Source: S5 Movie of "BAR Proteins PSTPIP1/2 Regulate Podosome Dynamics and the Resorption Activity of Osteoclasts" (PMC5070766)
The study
The authors examine PSTPIP1 and PSTPIP2, two related membrane-scaffolding proteins, in osteoclasts derived from the mouse macrophage line Raw264.7 with RANKL. They ask how these proteins relate to podosomes, small F-actin-rich adhesion structures. On glass, podosomes form but do not pack into sealing zones.

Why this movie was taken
It compares the two proteins in the same living cell. Osteoclasts on glass were transfected to express GFP-PSTPIP1 (green) and mRFP-PSTPIP2 (red); no actin marker is listed for this movie. It is a single two-colour merged view, without depletion or drug treatment. Imaging was by TIRF microscopy, 48 h after transfection. The paper gives one frame per 2 s, and 5 min of recording in the methods; the file has only 35 frames, so the interval between them is uncertain. No clock or scale bar is visible in the frames supplied.

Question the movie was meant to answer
Where do the green and red signals appear in the cell, how does each change over time, and how do they relate to each other at individual spots?

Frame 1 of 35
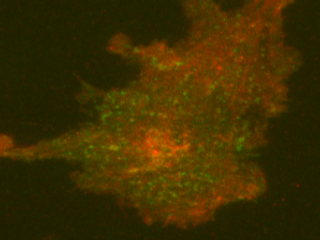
This osteoclast is gripping glass with its ventral membrane, the thin layer that TIRF illuminates. Osteoclasts adhere there through podosomes: in other work, a core of Arp2/3-branched actin driven by WASP, surrounded by integrins and adaptors, typically turning over within minutes. PSTPIP1 and PSTPIP2 both have an F-BAR domain that binds and tubulates PI(4,5)P2 membrane in vitro (PMC2702820), and both can bind PEST-family phosphatases, but only PSTPIP1 carries an SH3 domain, which can bind WASP (PMC8273435). The movie asks whether that difference sends the two proteins to different places, or to the same place at different times.

At this moment the two proteins are distributed differently. GFP-PSTPIP1 gathers into many small puncta, plus a short rod at the indented margin, as expected if it sits at discrete structures. mRFP-PSTPIP2 is spread more evenly over the ventral membrane, reaching the lobed edges and the thin extension, with a strong patch beneath the cell body and a few bright spots. At the base of the upper projection both are strong, PSTPIP1 as a row of puncta within a PSTPIP2-rich area. PSTPIP1 is also raised across the central patch (about 1.65 times the cell mean, against 1.9 for PSTPIP2), so the patch may partly be membrane lying closer to the glass or folded. Without an actin marker, the puncta are only probable podosomes, and one frame cannot show whether either protein arrives first.

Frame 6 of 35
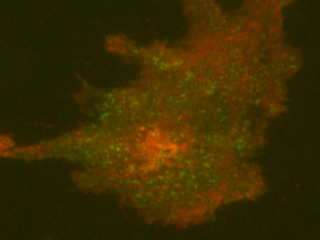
The osteoclast holds its footprint while the two proteins rearrange within it, so the turnover is local rather than a result of the whole cell moving. The clearest change is at the base of the upper projection: PSTPIP2 falls there from about 1.3 to 1.15 times the cell mean, while PSTPIP1 stays level in its row of puncta. The two proteins can therefore separate at a shared site, and because only one falls, lifting of the membrane cannot explain it alone.

PSTPIP1 keeps to the same neighbourhoods, including the rod at the indented margin, while individual puncta in between brighten, dim or shift from frame to frame. The cluster at the opposite lateral margin is weaker now. This would fit short-lived podosome-like sites renewed within a stable adhesive zone, although small vertical movements in the TIRF layer could also make puncta flicker.

PSTPIP2 remains concentrated beneath the cell body, but its patch changes shape: the branch on one side becomes less distinct and a nearby streak fades. That suggests a dynamic membrane domain, perhaps folded or tubulated. An isolated PSTPIP2 spot in the upper body, with little PSTPIP1 in it, is gone within about three frames. Some puncta still carry both proteins, but no consistent order of arrival is resolved.

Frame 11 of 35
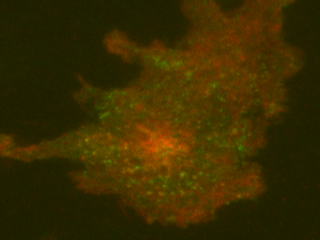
The PSTPIP2 domain beneath the cell body is reorganising: its open, branched mesh gradually fills in to a continuous centre, and by now short straight streaks radiate from it, the clearest toward the indented margin. Radial streaks would suit membrane tubules or folds drawn out along cytoskeletal tracks, and F-BAR proteins can bind such curved membrane, but this is a guess; the ventral membrane settling closer to the glass could also contribute. At the projection base PSTPIP2 continues to drain away, down to the cell average, while PSTPIP1 stays about 1.25 times its own; meanwhile the knob at the projection's tip spreads over about a fifth more area than at the start.

PSTPIP1 behaves differently. Below the domain its puncta stand out more clearly, and one bright punctum stays in place over several successive frames, so not all the earlier flicker reflects rapid turnover. In the upper body puncta look fainter, but fine PSTPIP2 detail softens there too, so weaker focus or contact explains this at least as well as lost sites. The clusters at the projection base and indented margin persist, the latter including the short rod. Several lower puncta carry both proteins, still without a readable order of arrival.

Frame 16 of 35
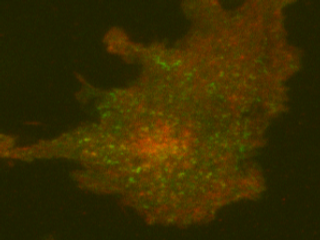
PSTPIP2's domain beneath the cell body loses its radial streaks within the first few frames, loosening into a broader, granular patch with a dimmer centre. The domain outlasts its own fine structure, so the streaks were transient. They go as the rest of the cell comes into sharper detail, so blurring does not explain the loss; short-lived tubules or folds that retract or break up would fit.

PSTPIP1 is redistributing among sites. Upper-body puncta reappear in the first frame of the interval, so their previous fading was mostly optical. The field beneath the lower body is at its most distinct early, then begins to thin; its long-lived punctum dims by about a third but stays. Meanwhile a few sites between that field and the root of the thin extension become brighter, so a uniform loss of TIRF contact cannot explain everything. At the indented margin the rod loosens and shortens, whereas the cluster at the projection base sharpens into a short, bent line. PSTPIP1 assembles into membrane-associated filaments in other transfected and untransfected cells (PMC2702820), so the line may be such a filament as well as a curved membrane or actin edge.

Sites near the extension root often carry both proteins, while the projection-base line is now PSTPIP1 alone above its surroundings, PSTPIP2 having left that area: co-recruitment varies by site, and the order of arrival is still unresolved.

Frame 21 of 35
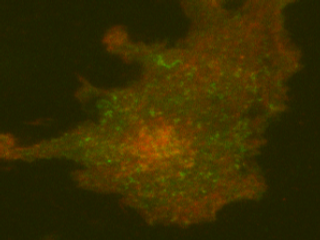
The osteoclast dismantles one set of sites while keeping another. Between the PSTPIP2 domain and the thin extension, most of the puncta that carried both proteins fade, and the bright pair below the domain dims; the punctum nearest the extension root and one isolated PSTPIP1 punctum stay. PSTPIP1 persists at the projection base, where the bent line becomes a more continuous curve, and at the indented margin, where puncta now form small arcs. The line's persistence makes general loss of focus an unlikely full explanation. It behaves less like a single podosome than like a PSTPIP1 filament or a scaffold along a curved membrane or actin edge, though that is a guess.

PSTPIP2's domain spreads by about a sixth in area, its lower edge reaching toward the area where puncta faded. Its centre looks dimmer, but mRFP is fading across the whole cell, and relative to the rest of the cell the centre keeps its level. Membrane settling closer to the glass as adhesive sites disassemble could link the spreading to the lost puncta, but they may be independent.

At one fading mixed site PSTPIP2 is gone a frame or two before PSTPIP1 drops; at another both fall within the same frame step, so neither consistently leaves first.

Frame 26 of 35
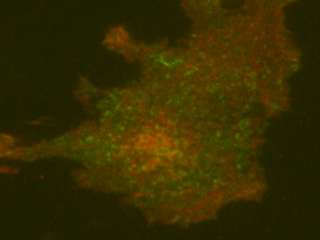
The osteoclast keeps its outline while its individual sites turn over. The isolated PSTPIP1 punctum between the PSTPIP2 domain and the extension root stays put and bright for two frames, then falls to background over the next two frame steps while neighbouring puncta remain and a new one forms beside it. This suggests local disassembly or internalisation rather than the whole membrane lifting. PSTPIP1 keeps its curved line at the projection base and small arcs at the indented margin, and at the opposite lateral margin its puncta now gather into similar arcs. These could be podosome clusters or curved membrane. The knob at the projection's tip brightens in both proteins, which fits membrane pressing closer to the glass there.

PSTPIP2's domain tightens, then loosens into a granular patch, so last interval's spreading looks like part of a fluctuation. Near the lower margin, PSTPIP2 forms bands parallel to the edge, perhaps membrane folds or ruffles. Outside the main footprint, a patch that was barely visible below the extension becomes distinct, probably a thin process touching the glass.

Beside the domain, one mixed spot appears briefly and fades, too fast to order the two proteins.

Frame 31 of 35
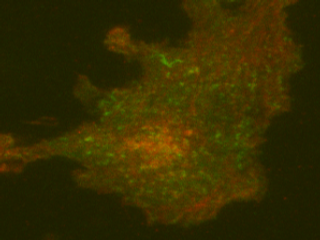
One site now forms with PSTPIP1 alone and another is led by PSTPIP2, a clear sign that the two proteins can be recruited separately. Between the PSTPIP2 domain and the opposite lateral margin, a PSTPIP1 punctum about doubles in brightness by the second frame step and then dims, but stays in place, with no PSTPIP2 rise. Later, a compact PSTPIP2 spot appears at the domain's edge on that side and brightens for two frames; a weaker PSTPIP1 signal builds at the same point, trailing it. The first could be a podosome-like site; the second may be a small fold, tubule or vesicle near the glass, which would draw in some of each F-BAR protein.

PSTPIP2's domain widens sideways and brightens along streaks, continuing its fluctuation. By the end, faint PSTPIP2 streaks run lengthwise through the upper body, and the band near the lower margin sharpens into a streak, perhaps membrane folded along cytoskeletal fibres. The patch below the extension joins it, so the extension broadens by taking in a thin process. PSTPIP1 keeps its line at the projection base, now with a bolder bend, while a mixed spot beside it has become brighter. That spot still gives no order of arrival.

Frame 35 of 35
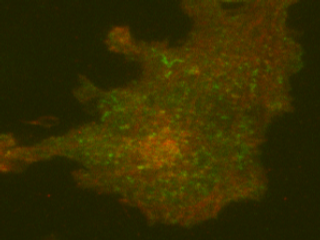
PSTPIP2's domain narrows while the osteoclast keeps its outline, ending the movie as a rounder patch beneath the cell body, so the earlier widening was again part of a fluctuation. The separate PSTPIP2 spot at its edge stretches and dims over two frames and is then lost, its weaker PSTPIP1 signal going with it, fitting a brief fold, tubule or vesicle better than a durable adhesion. The streak near the lower margin also weakens, perhaps as folded membrane relaxes.

At the domain's lower edge, toward the extension, a small mixed site brightens from midway and is strongest in the final frame. PSTPIP1 rises there first and PSTPIP2 a frame later, the reverse of the spot just lost, which argues against a fixed order. Nearer the extension root, a punctum holds its place but ends more PSTPIP1-dominated; PSTPIP2 may leave first there, though a change this small cannot establish that.

In the upper body, membrane now bridges the mouth of the notch between the two lobes, leaving a slit. PSTPIP1 retains its line at the projection base and the cluster at the indented margin. Overall, PSTPIP1 favours discrete, sometimes persistent sites and PSTPIP2 a fluctuating membrane domain, with partial overlap; their link to podosomes remains inferred without an actin marker.

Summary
The osteoclast largely keeps its adhesive footprint while its ventral membrane remodels locally. PSTPIP1 marks discrete sites, probably including podosomes, whereas PSTPIP2 covers more of the membrane and concentrates in a changing domain beneath the cell body, where PSTPIP1 is also raised.

That domain starts branched (frame 1), fills in with radial streaks (frame 11), loosens and spreads (frames 16–26), widens (frame 31) and narrows to a rounder patch (frame 35). PSTPIP1 puncta in the lower body are most distinct around frames 11–13 and thin out by about frame 24. At the projection base both proteins start strong; PSTPIP2 falls from 1.3 times to the cell average by frame 11, while PSTPIP1 stays near 1.25 times and becomes a bent line by frame 16 that lasts to the end.

In other work, both F-BAR domains tubulate PI(4,5)P2 membrane and PSTPIP1 forms membrane filaments (PMC2702820), and PSTPIP1's SH3 domain can bind WASP (PMC8273435). This could explain the different patterns, but the movie does not test it. mRFP loses about a quarter of its signal while GFP holds steady, so PSTPIP2 dimming counts only relative to the cell. The 35 frames would span about 68 s at 2 s per frame, or nearly 5 min if they cover the whole recording, so turnover rates cannot be given.

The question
The movie answers this partly. Location is clear: PSTPIP1 favours puncta, arcs and a line, while PSTPIP2 favours broader membrane and the central domain (frames 1, 11, 35). About a quarter of PSTPIP1 puncta sit on a clear PSTPIP2 peak, against 7% expected by chance. Change over time is also visible: PSTPIP1 sites range from brief to lasting, whereas PSTPIP2's domain fluctuates (frames 11, 21, 26, 35).

At individual spots the two signals tend to rise and fall together, most strongly within the same frame, and neither leads on average in either half of the movie. Shared movement toward the glass could cause part of this. Single sites go both ways: PSTPIP2 leads one spot (frames 29–32), PSTPIP1 leads another (frames 33–35), and one punctum forms without PSTPIP2 (frames 27–31). No consistent order emerges. Without an actin marker none can be assigned to podosomes; in the paper's companion movie of PSTPIP1 with an actin probe, only about a third of PSTPIP1 puncta sit on a clear actin peak.

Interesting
1. PSTPIP1 puncta at the projection base give way to a lasting, bending line as PSTPIP2 leaves the area (frames 1–16, then to 35). PSTPIP1 may form a filament, or scaffold a curved membrane or actin edge, there. I am confident of the line and of PSTPIP2's loss, not their cause. LifeAct, a membrane dye, nocodazole and F-BAR or SH3 mutants would test it.

2. PSTPIP2 forms temporary streaks radiating from its domain (frame 11). These could be tubules or folds drawn along microtubules or actin. Confidence is moderate for the streaks and low for their identity, since height above the glass also matters. Adding a neutral membrane marker, then nocodazole or latrunculin, would separate these explanations.

3. The cell adds thin membrane around its edge. The notch between the two upper lobes halves in visible area and is bridged at its mouth (frames 1, 26, 35), a process below the extension appears and joins it (frames 21–31), and a PSTPIP2-bearing streak outside the cell, faint from the start, opens into a loop (frames 19–28). Confidence is good for the changes, though the notch meets the image edge, and low for the loop's origin. Wider-field TIRF with interference reflection would test contact.

